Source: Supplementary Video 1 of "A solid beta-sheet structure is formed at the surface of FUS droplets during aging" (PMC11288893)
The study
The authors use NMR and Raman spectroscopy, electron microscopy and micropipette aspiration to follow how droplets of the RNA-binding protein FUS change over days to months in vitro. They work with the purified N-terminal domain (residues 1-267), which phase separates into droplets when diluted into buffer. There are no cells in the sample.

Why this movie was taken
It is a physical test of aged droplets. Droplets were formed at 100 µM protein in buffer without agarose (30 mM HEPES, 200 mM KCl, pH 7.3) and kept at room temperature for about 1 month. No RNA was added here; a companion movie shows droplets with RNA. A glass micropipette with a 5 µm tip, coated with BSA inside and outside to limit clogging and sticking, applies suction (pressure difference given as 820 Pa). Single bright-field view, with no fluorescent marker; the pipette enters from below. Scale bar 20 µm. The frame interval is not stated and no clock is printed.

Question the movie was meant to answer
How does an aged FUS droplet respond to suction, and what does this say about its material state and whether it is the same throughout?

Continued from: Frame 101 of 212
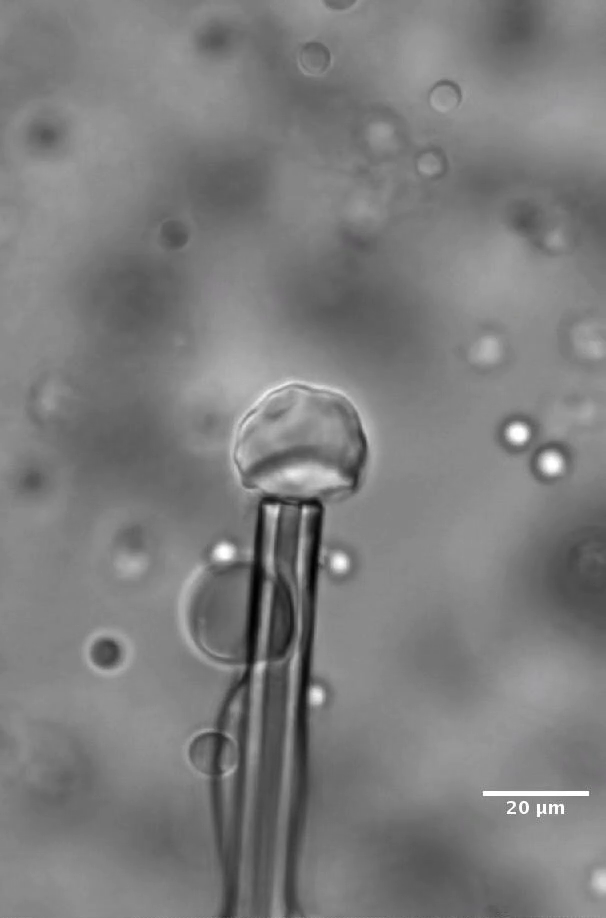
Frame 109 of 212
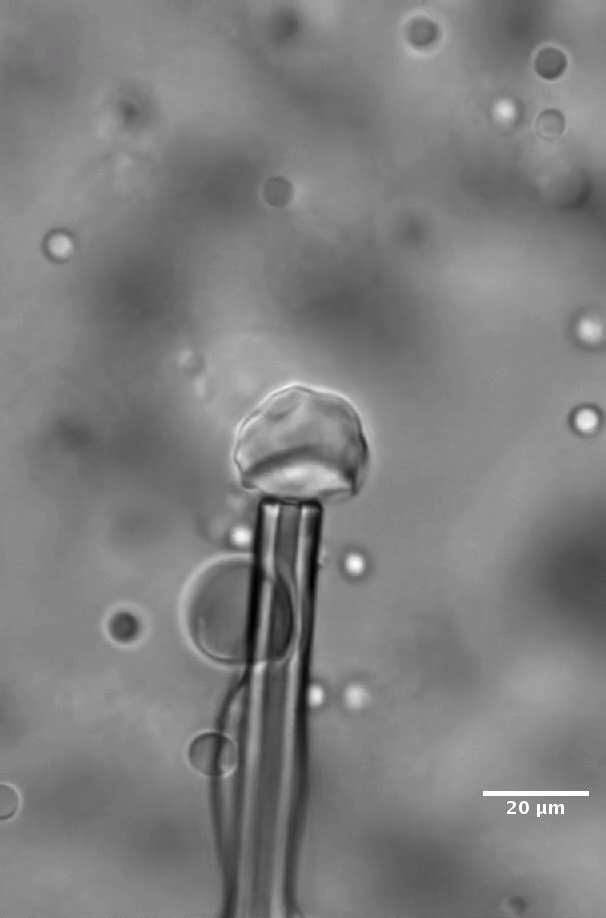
The aged FUS droplet keeps its crumpled form and loses a little more height. Its top sinks by about 0.4 µm with no change in width, and the small facets along the upper flank become slightly more angular, while the arc, the dent and the corners beside the mouth stay in place. The round shaft-bound droplet again shows no such creasing, and free droplets drift up to about 20 µm. The descent keeps the same slow pace, as expected for creep or steady loss of contents rather than a sudden failure.

The spacing of the facets, a few micrometres on a droplet about 25 µm wide, offers a clue. In elastic shells, thinner walls buckle into finer patterns, so this would suggest a skin probably well under a micrometre thick, although a viscous or gel-like core would alter that estimate. A gel stiffening from its surface inward could also crease this way, and no protein front in the bore yet shows that the core is liquid.

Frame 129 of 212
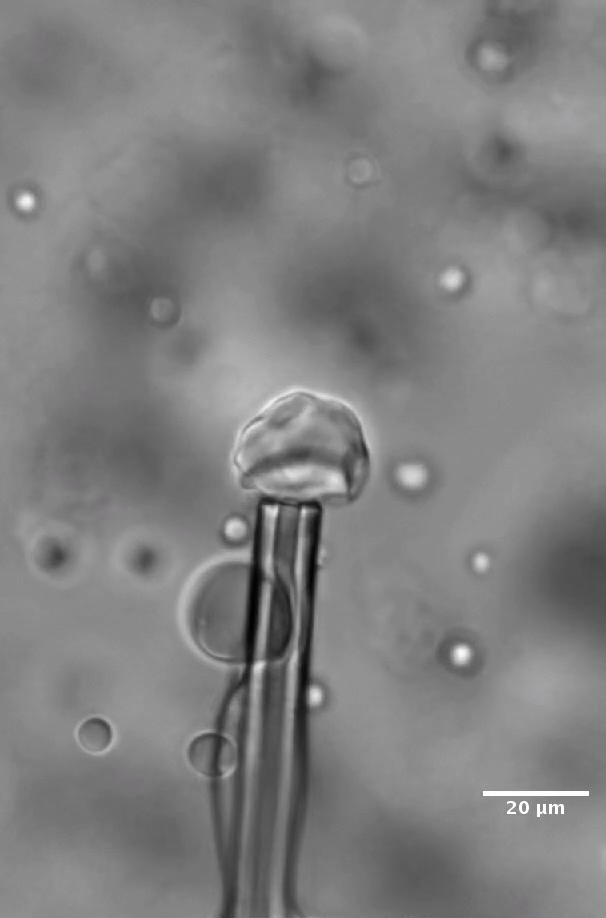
The aged FUS droplet is still collapsing slowly and unevenly, sinking by about 1 µm without narrowing. It is now only about 21 µm tall but still about 25 µm wide. The rate matches that of the earlier intervals, so the loss of volume is steady.

The lost volume shows up as deeper relief. The upper flank becomes more scalloped, mottling spreads between the dent and the arc, and the pale region beneath the arc breaks into finer creases with a sharper notch at one lower corner. Smaller folds between established ones suggest that the surface keeps its area by bending further, which supports a skin around softer contents, though a gel losing solvent could also wrinkle.

A bright body emerges beside the droplet late in the interval, but it travels with other free material and no tear appears, so it is a droplet passing behind rather than an expelled core. Another free droplet, about 3 µm across, comes to rest beside the shaft just below the mouth. Protein remains undetectable in the bore.

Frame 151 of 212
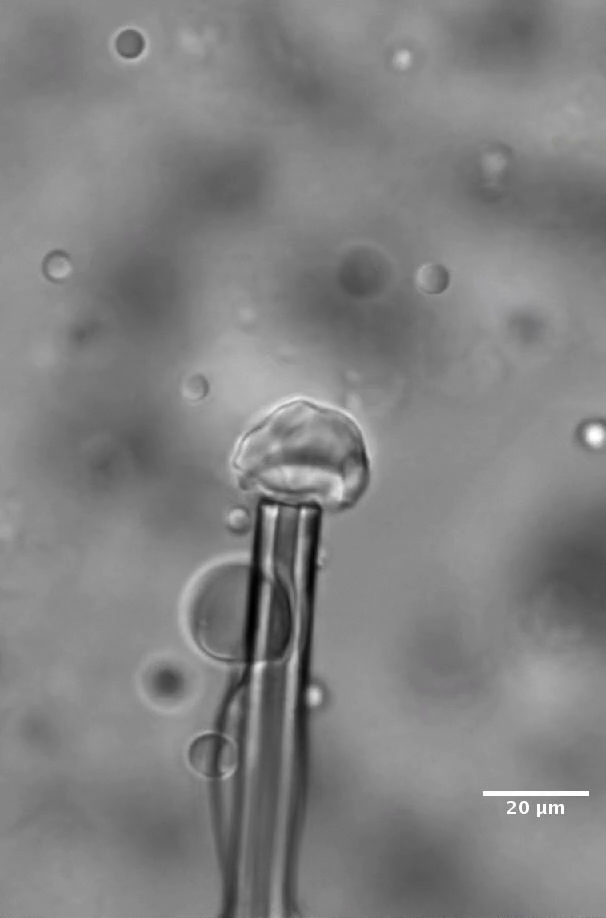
The aged FUS droplet continues to deflate like a partly emptied bag. Its top sinks by about another 1.5 µm, to roughly 20 µm above the rim, while its width stays near 25 µm. Because this happens gradually at about the previous pace, the loss of volume is still steady, with no sudden collapse.

The lost height goes into rearranged folds. The pale zone between arc and mouth becomes shallower as the dome descends, and on one side the sharp notch beside the mouth swells into a rounder lobe overhanging the rim. This is probably surplus surface pushed outward as the contents leave. Folds can therefore shift and reshape, so my earlier picture of creases simply deepening at fixed sites was too strict. The scalloped upper flank persists, so the surface is pliable yet still does not round up like a liquid.

The small droplet resting beside the shaft shrinks from about 3 to 2 µm, which suggests that protein is dissolving into the buffer; the larger shaft-bound droplet stays smooth and round. A skin over a softer interior fits best, but its contents may be lost to the buffer as well as to the pipette.

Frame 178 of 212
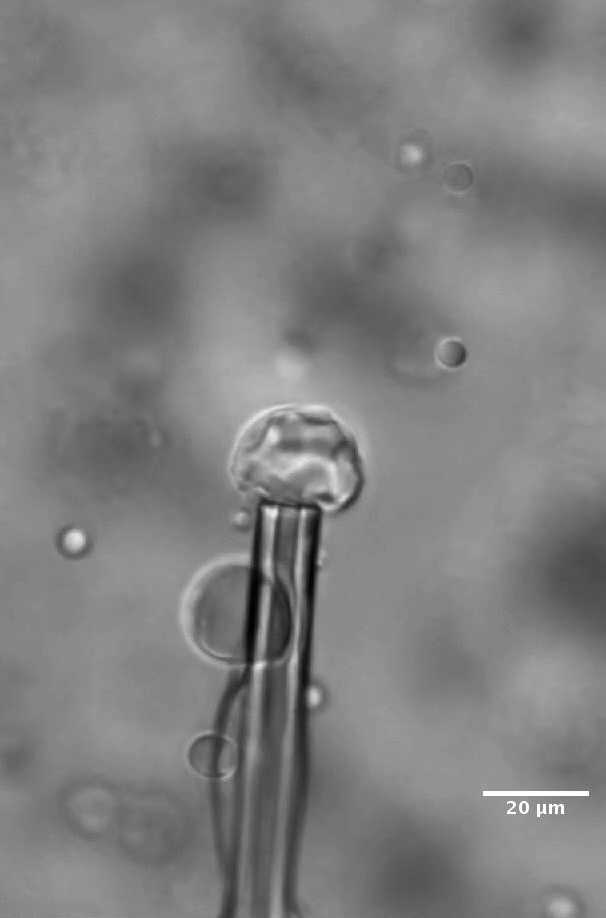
The aged FUS droplet keeps deflating, but its folds now reorganise instead of just deepening. Its top sinks by about 1 µm and one flank draws in by a similar or smaller amount. The arc above the mouth, which I had read as a stable inverted ridge, breaks up midway through the interval into irregular, angular creases that link with those near the top.

Meanwhile, the scalloped upper flank on one side bulges out and becomes rounder. This is unlikely to be tension restoring a liquid surface, because creasing inside the outline becomes more pronounced as the edge smooths. More likely, a pliable skin with too much area for its contents shifts its slack, letting one facet pop outward while others fold in. Slight rotation on the rim could also reveal a different side, and a small focus change may soften the edge.

The notch and overhanging lobe beside the mouth persist, without a visible tear. The bore still shows no protein front, so solvent loss from a gel remains possible.

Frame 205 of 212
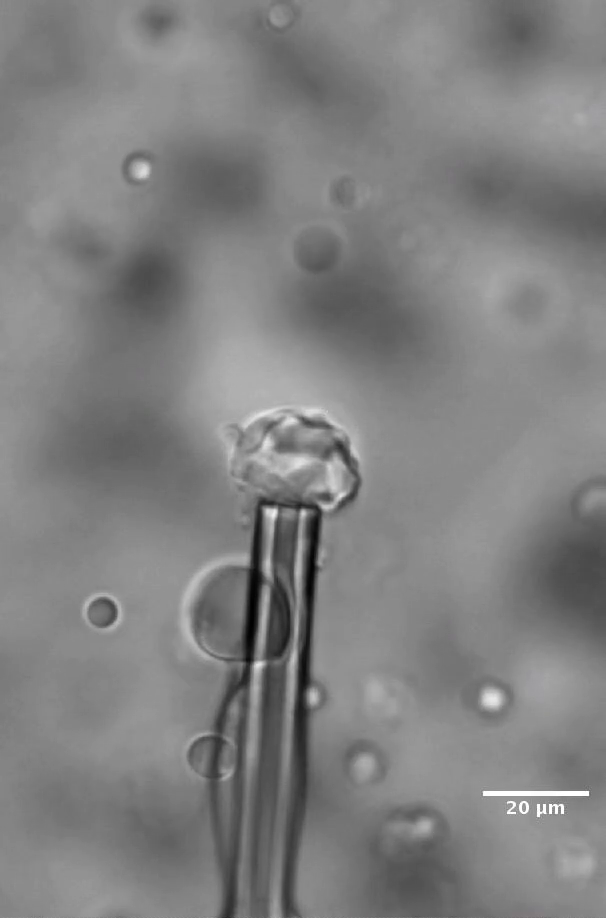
The aged FUS droplet keeps crumpling as its volume loss becomes hard to measure. Its top sinks by only about 0.3 µm and one flank draws in by somewhat more, while the large creases between dent and mouth keep their layout and divide into smaller angular facets. The flank opposite the recently rounded one becomes jagged. Fine folding around persistent creases fits a skin using up its surplus area and relaxing too slowly to round. The shaft-bound droplet's halo also thins, so a small focus shift may account for some of the sharpening and inward movement.

A small free droplet drifts up to the flank and begins to pass its edge without slowing or merging. It probably lies at another depth, so it says little about whether the surfaces have hardened. The tiny droplet beside the shaft, just below the mouth, has faded to little more than a micrometre, as expected if protein is still dissolving into the buffer.

No tear or protein front appears. A skin around a softer core remains the best reading, with solvent loss from a gel still possible.

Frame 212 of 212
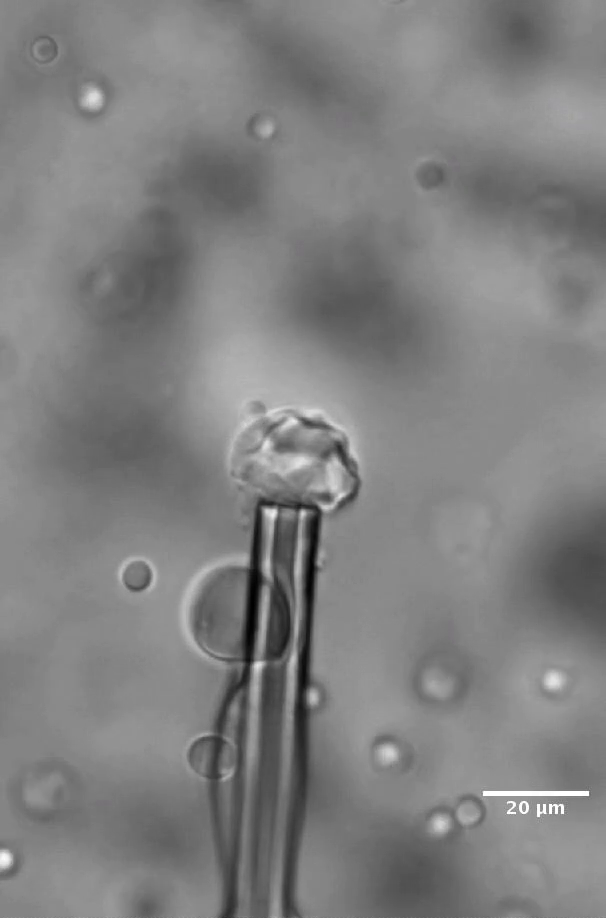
The aged FUS droplet ends the movie crumpled and essentially static. Its height, width, facets and notch beside the mouth do not measurably change, while free droplets drift about 10 µm, so its surface still shows no liquid-like rounding. The small free droplet slides on along the upper edge with the general drift and neither merges nor sticks, so it probably lies at another depth.

Over the whole movie, the droplet goes from about 27 µm across to roughly 24 µm wide and 18-19 µm tall, perhaps 40% less volume if it is symmetrical about the pipette axis. The larger shaft-bound droplet, which is not on the mouth, also loses about 40% of its volume, from roughly 24 to 20 µm across, but stays round and smooth. Volume loss by itself therefore does not show that the held droplet drained into the pipette. What sets it apart is that its surface folds rather than shrinks under suction. That fits an aged, solid-like skin around a softer interior, so the droplet is probably not the same throughout. No protein front was seen in the bore, so loss of protein or solvent to the buffer remains possible. Without a pressure release, elastic and permanent folding cannot be separated.

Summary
The droplet is a dense phase of disordered FUS chains, held together by many weak contacts. In other work, ageing makes some of these contacts long-lived, turning liquid toward solid. No clock is shown, so times are frame numbers.

From frame 1 to about frame 49, the suctioned droplet stays round while it shrinks steadily, by about 2 µm in diameter. A patch of disturbed structure appears above the mouth around frames 26-29 and grows through frame 59. From about frame 49 the width stops falling. One flank flattens near frames 53-59, by frame 74 the free surface buckles into flats and corners, and by frame 129 it is a scalloped dome about 21 µm tall but still 25-26 µm wide. The top sinks at an almost constant pace until about frame 160, then slows. Folds shift and subdivide, and by frame 212 the droplet is crumpled and nearly static, 18-19 µm tall, with perhaps 40% of its volume lost. Its surface folds because it bends more easily than it shrinks, which interfacial tension on a simple liquid would prevent.

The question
The movie answers partly. It clearly shows that the aged droplet is not a simple liquid: it crumples gradually on the pipette, and creases survive from frame 74 to frame 212 instead of rounding up. In the companion movie with RNA, a droplet instead flows into the bore behind a sharp front and is drawn in. A solid-like, pliable skin around a softer interior is the best reading, so the droplet is probably not the same throughout; the folding in frames 74, 129 and 212 supports this most strongly. It agrees with other work in which full-length FUS droplets, aged for hours, form a stiff β-sheet-rich shell around a fluid core before the solid spreads inward (PMC12479745). The movie does not show the core entering the pipette. The lost volume would fill about 200 µm of bore, yet no front crosses the nearly 80 µm in view, unless the bore was filled before frame 1. A gel losing solvent, or dissolution, remains possible. No pressure release is shown, so elastic and permanent folds cannot be separated. One droplet cannot show how typical this is.

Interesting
First, the held droplet loses about 20% of its volume while still round, and then, near frame 49, its width stops falling and folding begins. The skin may first lose area with its contents and then resist. Moderately sure; surface-bound tracer beads and measured pressure steps would test this.

Second, droplets away from the mouth also lose volume. The larger shaft-bound one shrinks smoothly from about 24 to 20 µm, some 40% of its volume, and a 3 µm droplet resting beside the mouth dwindles almost to nothing between frames 115 and 212. A 9 µm droplet on the shaft keeps its size. Protein therefore probably dissolves into the buffer from some droplets but not others, perhaps because they have hardened to different degrees. Dissolution may explain much of the held droplet's loss, leaving the crumpling as the clearest effect of suction. The smooth shrinkage of the large neighbour also warns that not every droplet of this age need carry a skin that resists shrinking. Fairly sure of the shrinkage, less of the cause; a sealed chamber without suction, with z-stacks, would test it.

Third, folds migrate and one flank bulges outward between frames 151 and 178, so the skin may remodel rather than crease permanently. Moderately sure, since rotation is possible; labelled FUS with local photobleaching of skin and core, followed by pressure release, would test this.

